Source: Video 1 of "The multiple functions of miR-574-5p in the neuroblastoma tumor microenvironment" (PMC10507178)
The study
The authors ask what the microRNA miR-574-5p does inside neuroblastoma cells and, when carried in small extracellular vesicles (sEV) released by these cells, what it does to other cells of the tumour environment, such as fibroblasts.

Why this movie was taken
Before testing effects of the vesicles on fibroblasts, the authors examined how the two meet in live culture. Human fetal lung fibroblasts (HFL1) were given sEV purified by ultracentrifugation from the neuroblastoma line SK-N-AS. The sEV were stained with the lipophilic dye DiO (green; the brightest spots look yellow) and nuclei with Hoechst (blue). The grey background appears to be transmitted light, which the caption does not mention. Single panel; imaging began after the sEV were added, one frame every 5 min, 11 frames, about 50 min. No clock is printed; the length of the white scale bar is not given. Two microscopes are listed in the methods, and which was used here is not stated.

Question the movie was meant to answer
Where is the DiO signal relative to the fibroblasts, and does this change over time?

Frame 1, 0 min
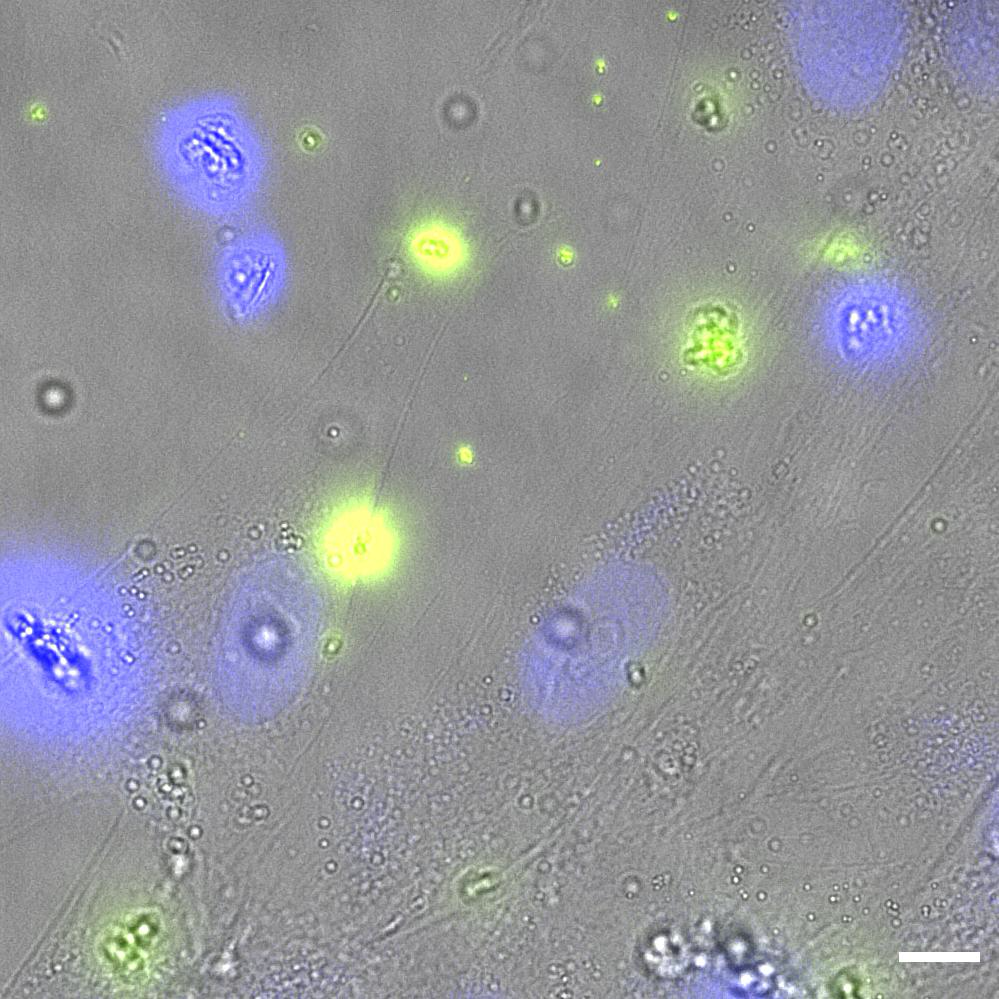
Human lung fibroblasts are the recipient cells here: flat, adherent cells whose actin bundles and thin processes hold them to the substrate, and whose membrane constantly samples the medium. Neuroblastoma sEV are membrane-bound carriers of RNA and protein, including miR-574-5p. In other cells, such vesicles bind the surface and are mostly endocytosed, then carried along microtubules toward perinuclear endosomes and lysosomes; some may fuse and release cargo. The movie asks whether DiO-labelled material associates with the fibroblasts and moves.

At this first time point, several fibroblasts are well spread, with large, evenly Hoechst-stained oval nuclei, granular cytoplasm probably rich in endosomes or lipid droplets, and long fibres. Smaller, brighter, clumped Hoechst-stained bodies are probably rounded or dying cells or their debris. DiO is already concentrated in discrete bodies, one of them right beside a fibroblast nucleus, others along thin processes or where no cell edge is clear. It does not outline whole cells or fill their nuclei, but the display sets dim DiO to black, so a weak diffuse label would be missed. The largest bodies approach half a nucleus in length, far beyond single sEV of roughly 100 nm, so they are probably sEV clusters, dye aggregates, labelled debris or loaded compartments. A single widefield-like view cannot tell whether they lie on, above or inside the cells.

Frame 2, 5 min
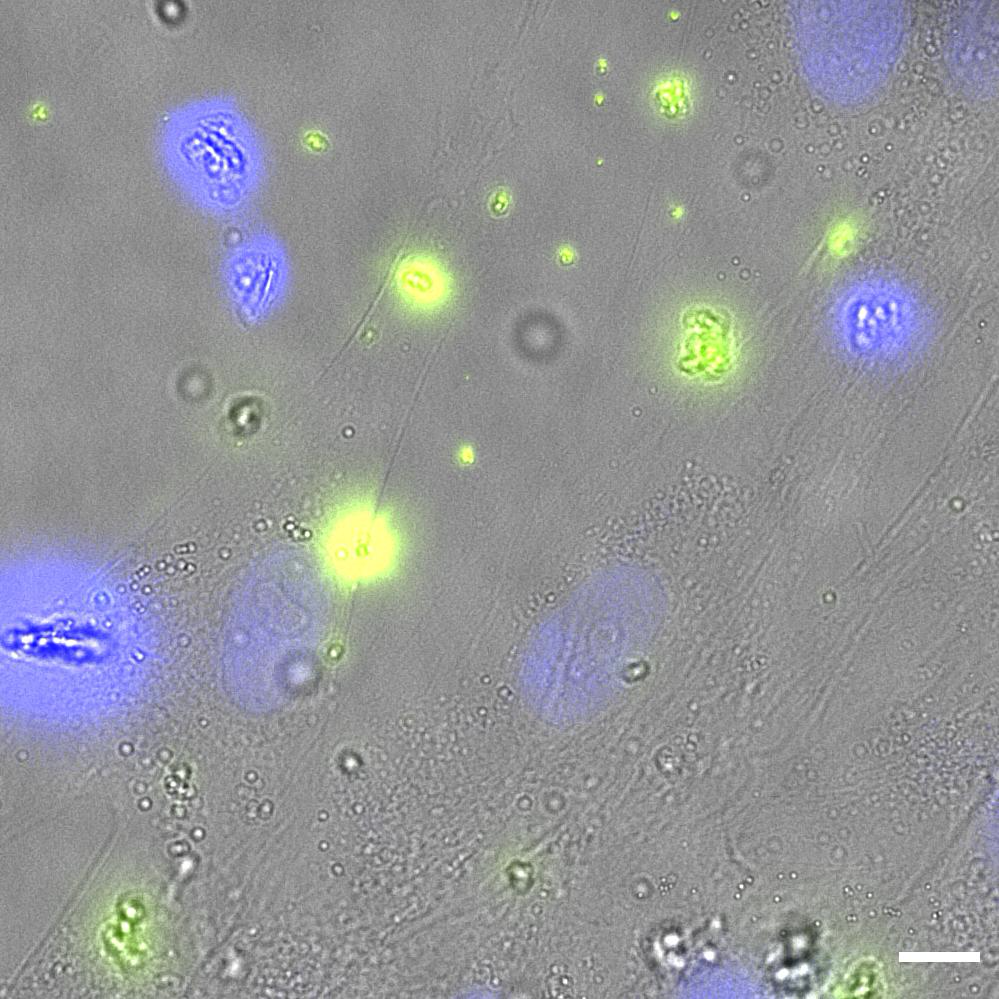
Vesicle-derived material now separates into anchored and mobile populations. Several small DiO bodies stay where they were over five minutes, as does the large one beside the fibroblast nucleus, so these are probably stuck to substrate or cell, or held inside one. By contrast, the bright compact body near the tip of a thin fibroblast process has shifted about its own width, and a faint DiO companion, ahead of it and nearer the cell body, moved a similar distance along the fibre. The companion could be riding the process, by membrane or cytoskeletal transport, but two positions cannot exclude drift.

Drift is plausible because unlabelled round particles have also left or shifted over the spread nuclei, which barely moved. DiO bodies newly sharp in the cell-poor area are probably settling into focus, so they do not show new uptake. One Hoechst-bright clump has turned from oblique to flatter, as a loosely attached, rounded cell might.

The fibroblast nuclei are dimmer, and the faint Hoechst haze over the granular cytoplasm has nearly gone. This is probably bleaching rather than DNA loss, and it means the cells are receiving an appreciable light dose. They keep their spread shape, with no visible general rise in cytoplasmic DiO.

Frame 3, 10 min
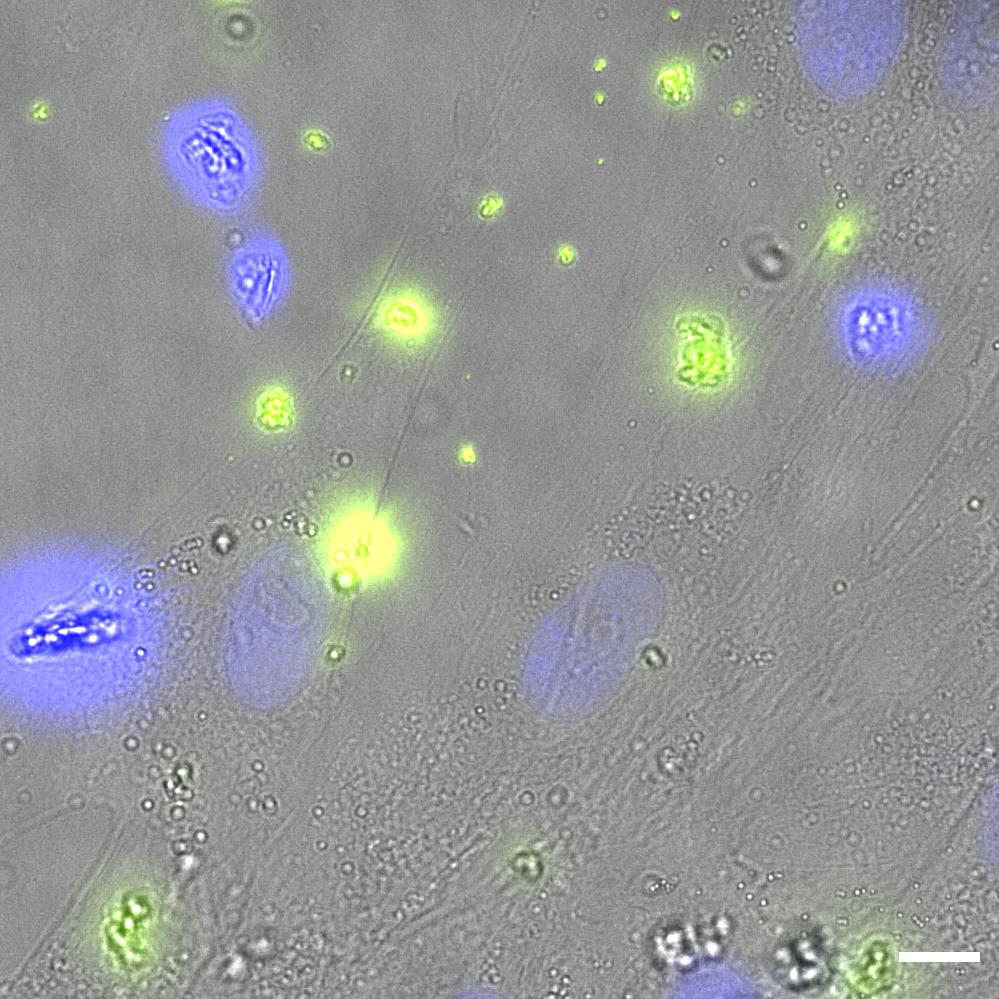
Labelled material is still reaching the cell layer from the medium. A compact DiO cluster now sits in focus near the inner end of the thin fibroblast process, close to where a dark, faintly labelled particle hung at 5 min; it is probably that particle settling, so its sudden brightness is not uptake. A round body has also appeared at the edge of the large perinuclear DiO body, which itself stays put.

The bright body and the faint companion ahead of it have both moved again toward the cell body, by similar distances, while the process stayed still. An unlabelled particle nearby moved roughly the same way, but small DiO spots did not. This fits rearward flow of fibroblast surface carrying attached cargo, or a local current moving loose particles; it weakens the idea of a motor carrying one body alone. The Hoechst-bright clump has turned further in the same direction as before, so it pivots on a loose attachment. Spread fibroblasts show no visible diffuse DiO gain.

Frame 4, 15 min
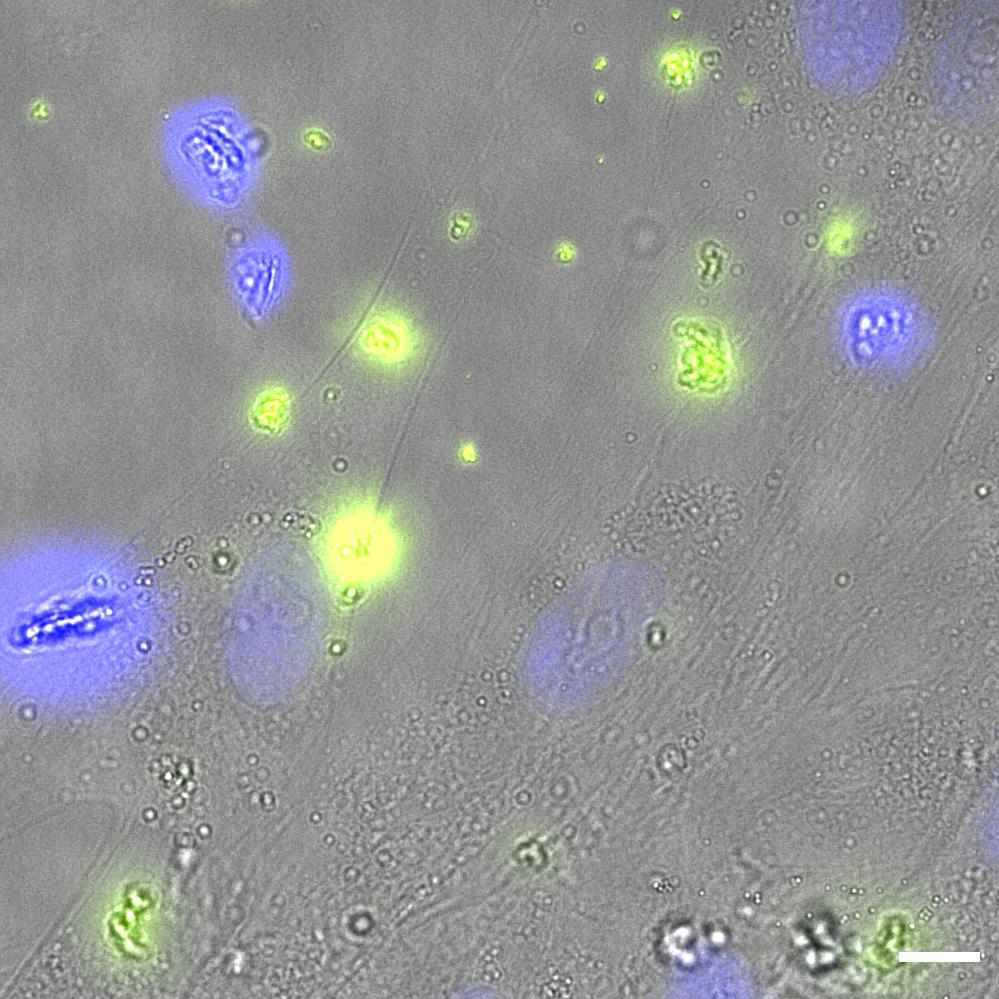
The fibroblast's upper surface is probably hauling attached vesicle material inward, an idea this interval strengthens. The bright body and its faint companion again travelled together toward the cell body by similar steps along the unmoved process, and a third, smaller DiO cluster off the process now moved roughly the same way. If a spread nucleus is 15 to 20 µm long, the pace is roughly 0.5 to 1 µm/min, within the range of actin-driven rearward surface flow in other fibroblasts.

A single field-wide current fits less well: DiO bodies elsewhere shifted in other directions, and several small spots stayed fixed, probably stuck to the substrate. Local eddies remain possible. The large perinuclear body is still in place.

A faintly labelled particle has come into focus beside the large DiO body over the right-hand fibres, probably by settling. Cytoplasmic DiO has not visibly risen, so association is clearer than internalization.

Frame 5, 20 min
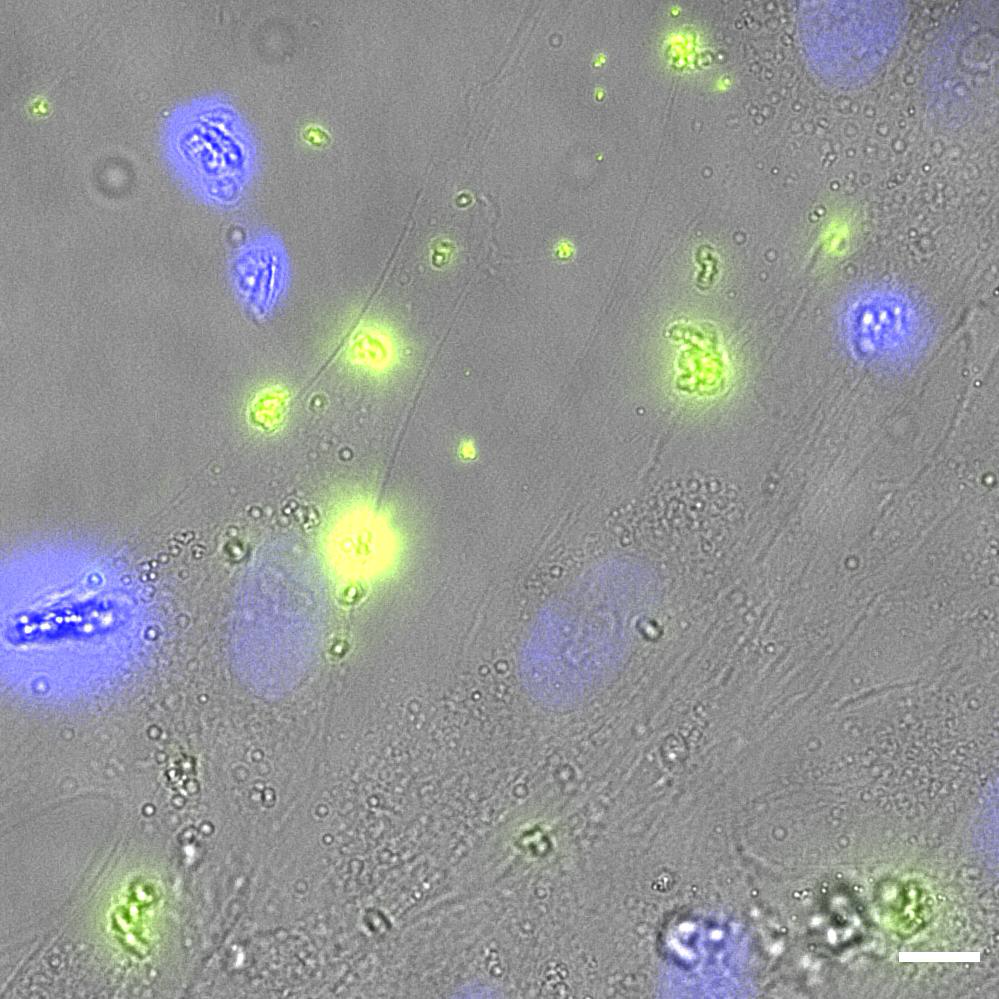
Vesicle-bearing material near the thin process is still being carried toward the fibroblast's body, but it no longer moves as one group. The bright body and the faint companion ahead of it both slowed, to roughly 0.3 to 0.4 µm/min against a 15 to 20 µm nucleus, and so stayed in step. The smaller DiO cluster trailing behind them kept its pace, roughly 0.6 to 0.8 µm/min, about twice as fast. The compact cluster across the process barely moved and the large perinuclear body stayed put. In spreading cells, actin flow is fast near the edge and slow inside, the change occurring where adhesions form (PMC2535565), so slower flow nearer the cell body probably fits; a shared adhesion zone could do the same.

A faint wavy outline, possibly a ruffling cell margin, lies behind the trailing cluster, where such a flow could begin. One nearby unlabelled particle moved inward too, but another moved the opposite way, so local currents remain possible.

The large DiO body over the right-hand fibres changed outline, as a loose aggregate might. Nothing shows DiO spreading visibly through the cytoplasm.

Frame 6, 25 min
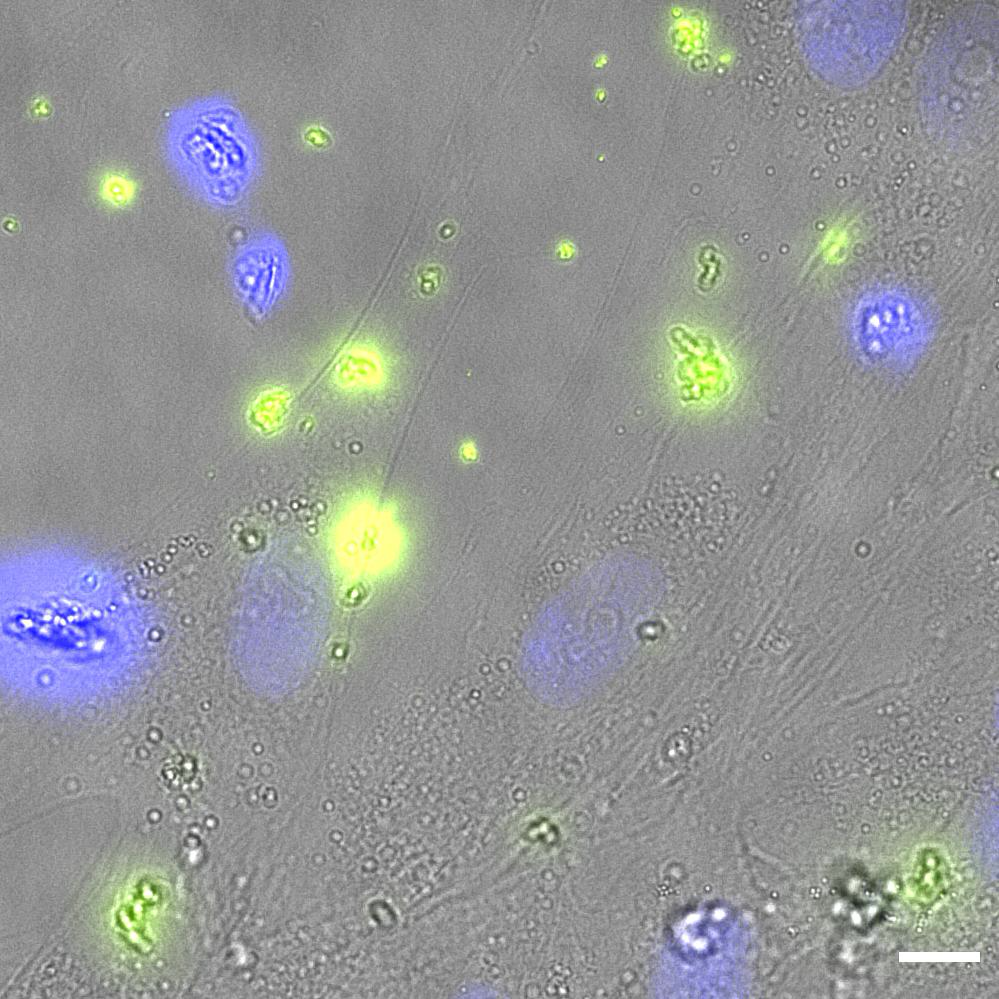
The fibroblast still seems to draw surface-bound material inward, and the graded pattern now rests on more cargo. Along the unmoved process, the outermost particle went furthest toward the cell body, the trailing DiO cluster somewhat less and the bright body least, roughly 0.7, 0.6 and 0.5 µm/min on the nuclear scale. The faint companion ahead of the bright body kept pace with it and is now sliding past the compact DiO cluster. That cluster stays put while its neighbour passes, so an adhesion probably holds it. Well labelled and barely labelled particles move alike, so this is probably surface flow that does not select vesicles. An unlabelled particle nearby moved the opposite way and may be loose in the medium.

DiO material is still arriving from above: a blurred particle over the cell-free area is now sharp and bright, most simply by settling. Near the right-hand debris, a DiO clump shifted together with unlabelled fragments, consistent with loose attachment. The large perinuclear body has hardly moved, and no diffuse cytoplasmic DiO is visible.

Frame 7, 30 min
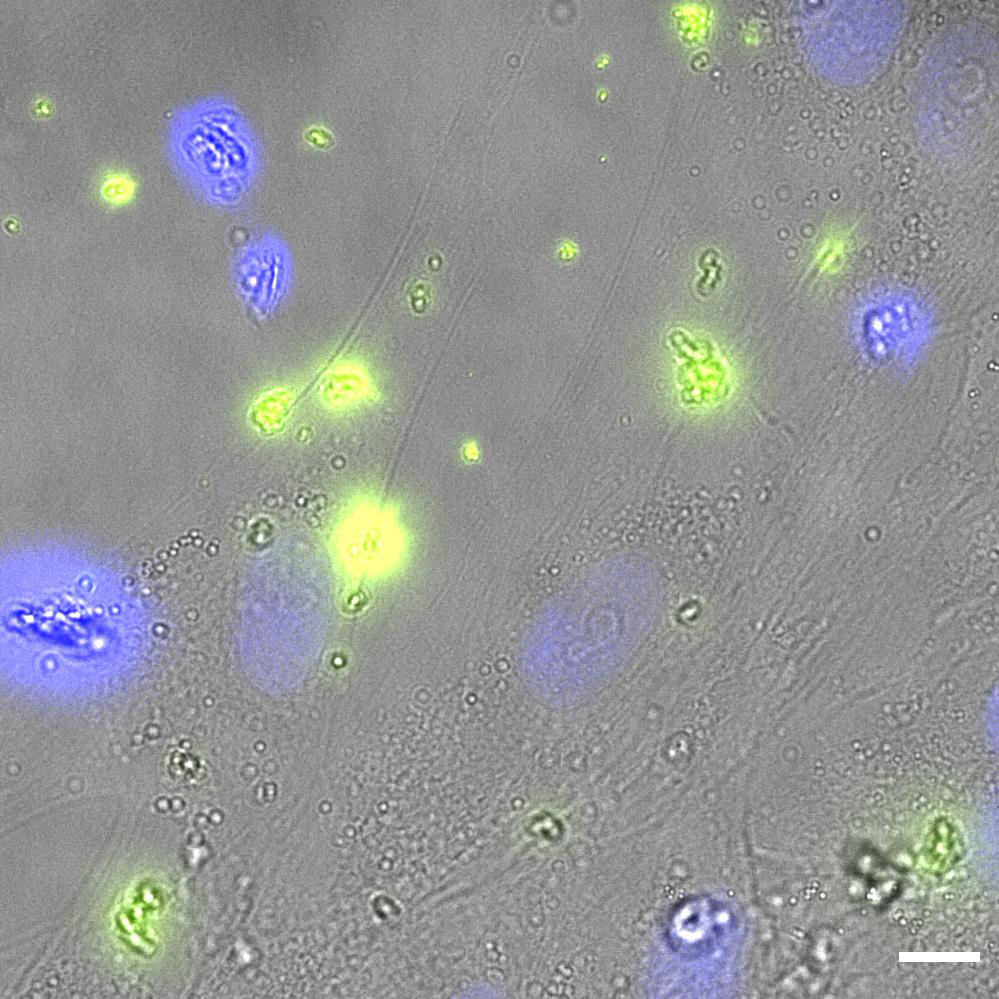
The fibroblast still seems to be moving surface cargo inward, but the neat speed gradient has blurred. Along the unmoved process, the outermost particle again went furthest toward the cell body, roughly 0.7 µm/min on the nuclear scale, and is closing on the trailing DiO cluster. That cluster has slowed to about 0.4 µm/min, slightly slower than the bright body ahead of it. The faint companion, now just past the anchored compact cluster, slowed most, to about 0.2 µm/min. Local adhesions or unequal coupling to surface flow probably add to any cell-wide gradient.

The bright body now sits just across the process from the anchored cluster; their glows overlap, but this does not show fusion. The unlabelled particle that had been moving outward turned inward, so small local currents may add to the transport.

Beside the central nucleus, a weakly labelled body that had lain at its edge moved off along the fibres, by roughly 0.7 to 0.9 µm/min, so resting next to a nucleus did not mean capture there. A DiO fragment has moved away from the uppermost cluster, and the right-hand DiO clump shifted again with its debris. The large perinuclear body is stationary, and no diffuse cytoplasmic DiO is visible, so uptake remains unproven.

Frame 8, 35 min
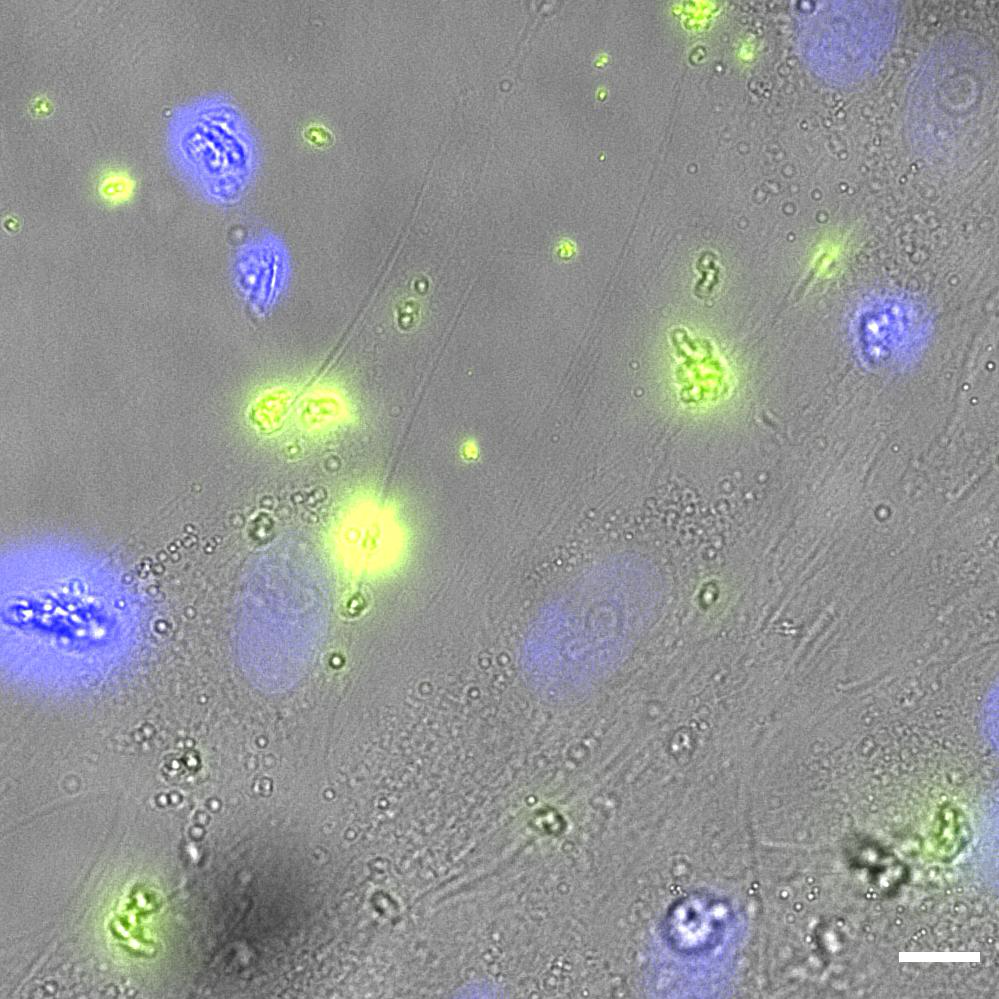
The fibroblast's inward surface transport continues, but the order of speeds has reversed, so the idea of a flow that slows steadily toward the cell body no longer holds. On the nuclear scale, the bright DiO body moved fastest, about 0.6 to 0.8 µm/min, against roughly 0.5 to 0.6 for the outermost particle and 0.3 to 0.4 for both the trailing cluster and the faint companion ahead. A body that slows and then speeds up has probably let go of an adhesion or coupled more firmly to moving cortex.

The bright body now lies close beside the anchored DiO cluster, yet both keep separate outlines, so they have neither fused nor visibly exchanged material. The large perinuclear body remains fixed.

Over the right-hand fibres, the weakly labelled body that left the central nucleus moved further away from it, and a neighbouring particle went the same way at a similar pace. They may ride another cell's surface or a local current, so movement toward a nucleus is not general. DiO still marks discrete bodies, with no visible cytoplasmic rise.

